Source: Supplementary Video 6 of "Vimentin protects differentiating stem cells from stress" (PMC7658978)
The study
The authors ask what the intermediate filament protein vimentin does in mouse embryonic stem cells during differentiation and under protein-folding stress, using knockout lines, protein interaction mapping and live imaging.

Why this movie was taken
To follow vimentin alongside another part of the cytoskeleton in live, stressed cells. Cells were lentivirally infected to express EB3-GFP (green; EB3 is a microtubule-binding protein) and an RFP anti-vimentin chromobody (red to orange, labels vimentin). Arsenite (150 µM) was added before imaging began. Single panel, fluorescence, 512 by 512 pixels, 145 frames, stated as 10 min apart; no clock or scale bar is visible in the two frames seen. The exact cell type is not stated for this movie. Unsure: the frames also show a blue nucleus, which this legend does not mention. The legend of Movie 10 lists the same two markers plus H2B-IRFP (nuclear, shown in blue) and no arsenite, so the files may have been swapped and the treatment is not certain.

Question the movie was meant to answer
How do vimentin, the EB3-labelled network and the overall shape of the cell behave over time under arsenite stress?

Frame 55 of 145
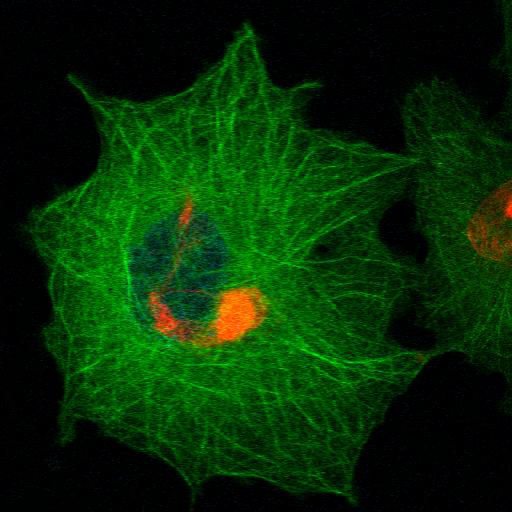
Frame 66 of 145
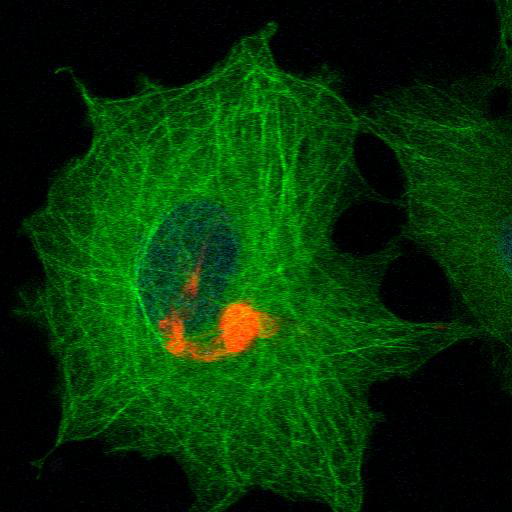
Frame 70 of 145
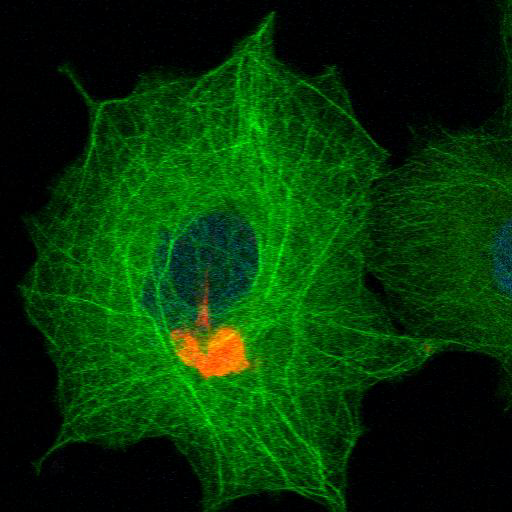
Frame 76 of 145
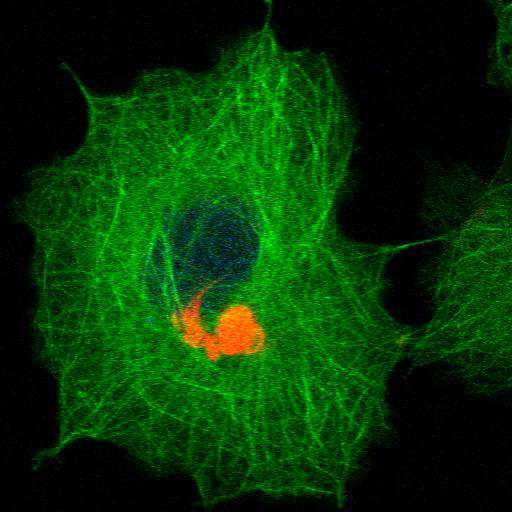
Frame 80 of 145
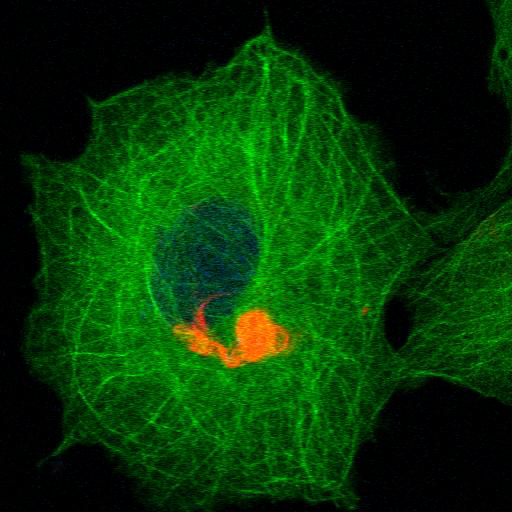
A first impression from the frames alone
A discrete vimentin speck waits at the cell contact, then travels inward to the cage in steps. The speck stays in the lower process through repeated tearing. It moves inward as the edge retracts (frames 76 to 80), is not carried back when the edge re-advances, pauses relative to the cage, and finally meets it. Part of the approach is the cage moving. The ratchet-like path, inward with retraction and no return with protrusion, would fit retrograde actin flow, dynein, or release of an adhesion-linked tether. It samples peripheral vimentin joining the central mass.

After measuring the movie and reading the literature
Edge speck drifts inward to join vimentin mass
In one cell, a small dot that the vimentin label picks out stays where the cell touches its neighbour, then over a few hours moves toward the cell centre, until the large vimentin clump beside the nucleus moves out to meet it.

Limits first: this is one speck in one cell, found in none of the five other movies opened, and its identity and motor are untested. No actin, adhesion or membrane marker and no inhibitor is available, and the knockout film has too little red to serve as a control.

Most of this cell's labelled vimentin is packed beside the nucleus from the start. One small red dot is not. It sits at the tip of the lower right process, where the cell touches its neighbour. In frames 54-95 its red signal, after removing green bleed-through, is always above the highest of 604 patches of the same cytoplasm. It is linked in all 58 frames from 53 to 110. A dot is visible at the same tip from frame 1, so the wait may last about 74 frames, or 12 hours at the stated interval. But in 11 of the 29 frames from 24 to 52 the signal is no better than control, so the identity of the early dot is inferred.

During the wait its distance to the nucleus stays near 250 px, although the process is torn and rebuilt. It then falls from 222 px at frame 74 to 137 px at frame 95. Along the line to the cage the dot supplies 86 px of this approach and the cage 16. After frame 95 the dot is almost still and the cage closes the gap. The 'pause' in frames 83-90 is the dot moving 30 px inward while the cage backs away by as much. By frames 114-118 no separate dot is seen; fusion is a guess.

The ratchet reading is not supported. One large step, at frames 78-79, matches an edge retraction. But the dot also moves in at frames 74-78 and 86-98 with the edge nearly fixed or further out, it slips out by 7-11 px when the edge advances, and step by step edge and dot are unrelated (rho 0.14, p 0.54). A slow centripetal drift describes the path; its cause, whether actin flow, myosin, dynein or release of a tether, cannot be told.

By eye, two of five other movies show peripheral vimentin gathering inward, one with no stress in its legend. The source paper reports vimentin retraction and aggregates dragged with it and shows peripheral fragments in a still, but not this dot. Vimentin particles outside a collapsed mass, and their motor-driven movement, are already described. What remains is one measured example of a known kind.

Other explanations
1. Non-vimentin puncta (lysosome, autofluorescent body, chromobody aggregate), about 22%. For: round, small and long-lived; nothing here tests identity. Against: same colour class as the cage. The knockout movie cannot decide.

2. Contact or neighbour material taken up when the junction tears, about 12%. For: it starts at the shared contact, and the neighbour has faint red patches in frames 74-82 and 107-111. Against: it lies at this cell's own tip; no crossing is seen.

3. Cage and cell displacement explain the whole approach: rejected for frames 74-95 (speck 86 px, cage 16), correct for 95-110 (speck -3, cage 36).

4. Different specks linked by mistake: unlikely in frames 53-110, possible in 24-52, quite possible in 1-23.

5. Green bleed-through from a microtubule tip: rejected for frames 54-95.

6. Dynein versus actin flow versus myosin: cannot be separated; mean speed about 4-5 px per frame, with no scale bar and stated 10 min frames.

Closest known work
Nearest opened: PMC7658978 (source): peripheral vimentin and attached aggregates retract to the cage. What is left as new is only the history of one speck at a contact and the measured split between speck and cage motion.

PMC3376126 (opened, passages): withaferin A pulls vimentin into a juxtanuclear mass, with particles and squiggles left between mass and cell surface. Same: isolated pieces outside a central mass. Differs: a drug, fixed cells in the passages read, no single-particle history at a contact.

PMC12989643 (review, opened, passages): vimentin particles and squiggles; two-way motility by kinesin-1 and dynein, plus myosin-mediated repositioning. General mechanism, not this event.

Search abstracts only, not opened: PMC12237251 (motor-forced perinuclear clustering), PMC6755999 (vimentin broken into squiggles and particles at the cell edge), PMC3946293 (VE-cadherin trans-endocytosis, relevant to rival 2).

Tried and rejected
Ratchet test, inward with retraction and no return with advance: no step correlation in three windows (rho 0.14, 0.16, 0.17) and the opposite sign in a fourth (frames 53-74, rho -0.50, p 0.022; edge measure broken by holes). Search for other specks: the list is dominated by vimentin strands over the nucleus and gives no second clean traveller. Search in 5 other movies: loose relatives only, by eye. Knockout control: not usable. Intensity not used as evidence, because brightness changes late and frames such as 86, 91 and 100 are dim.

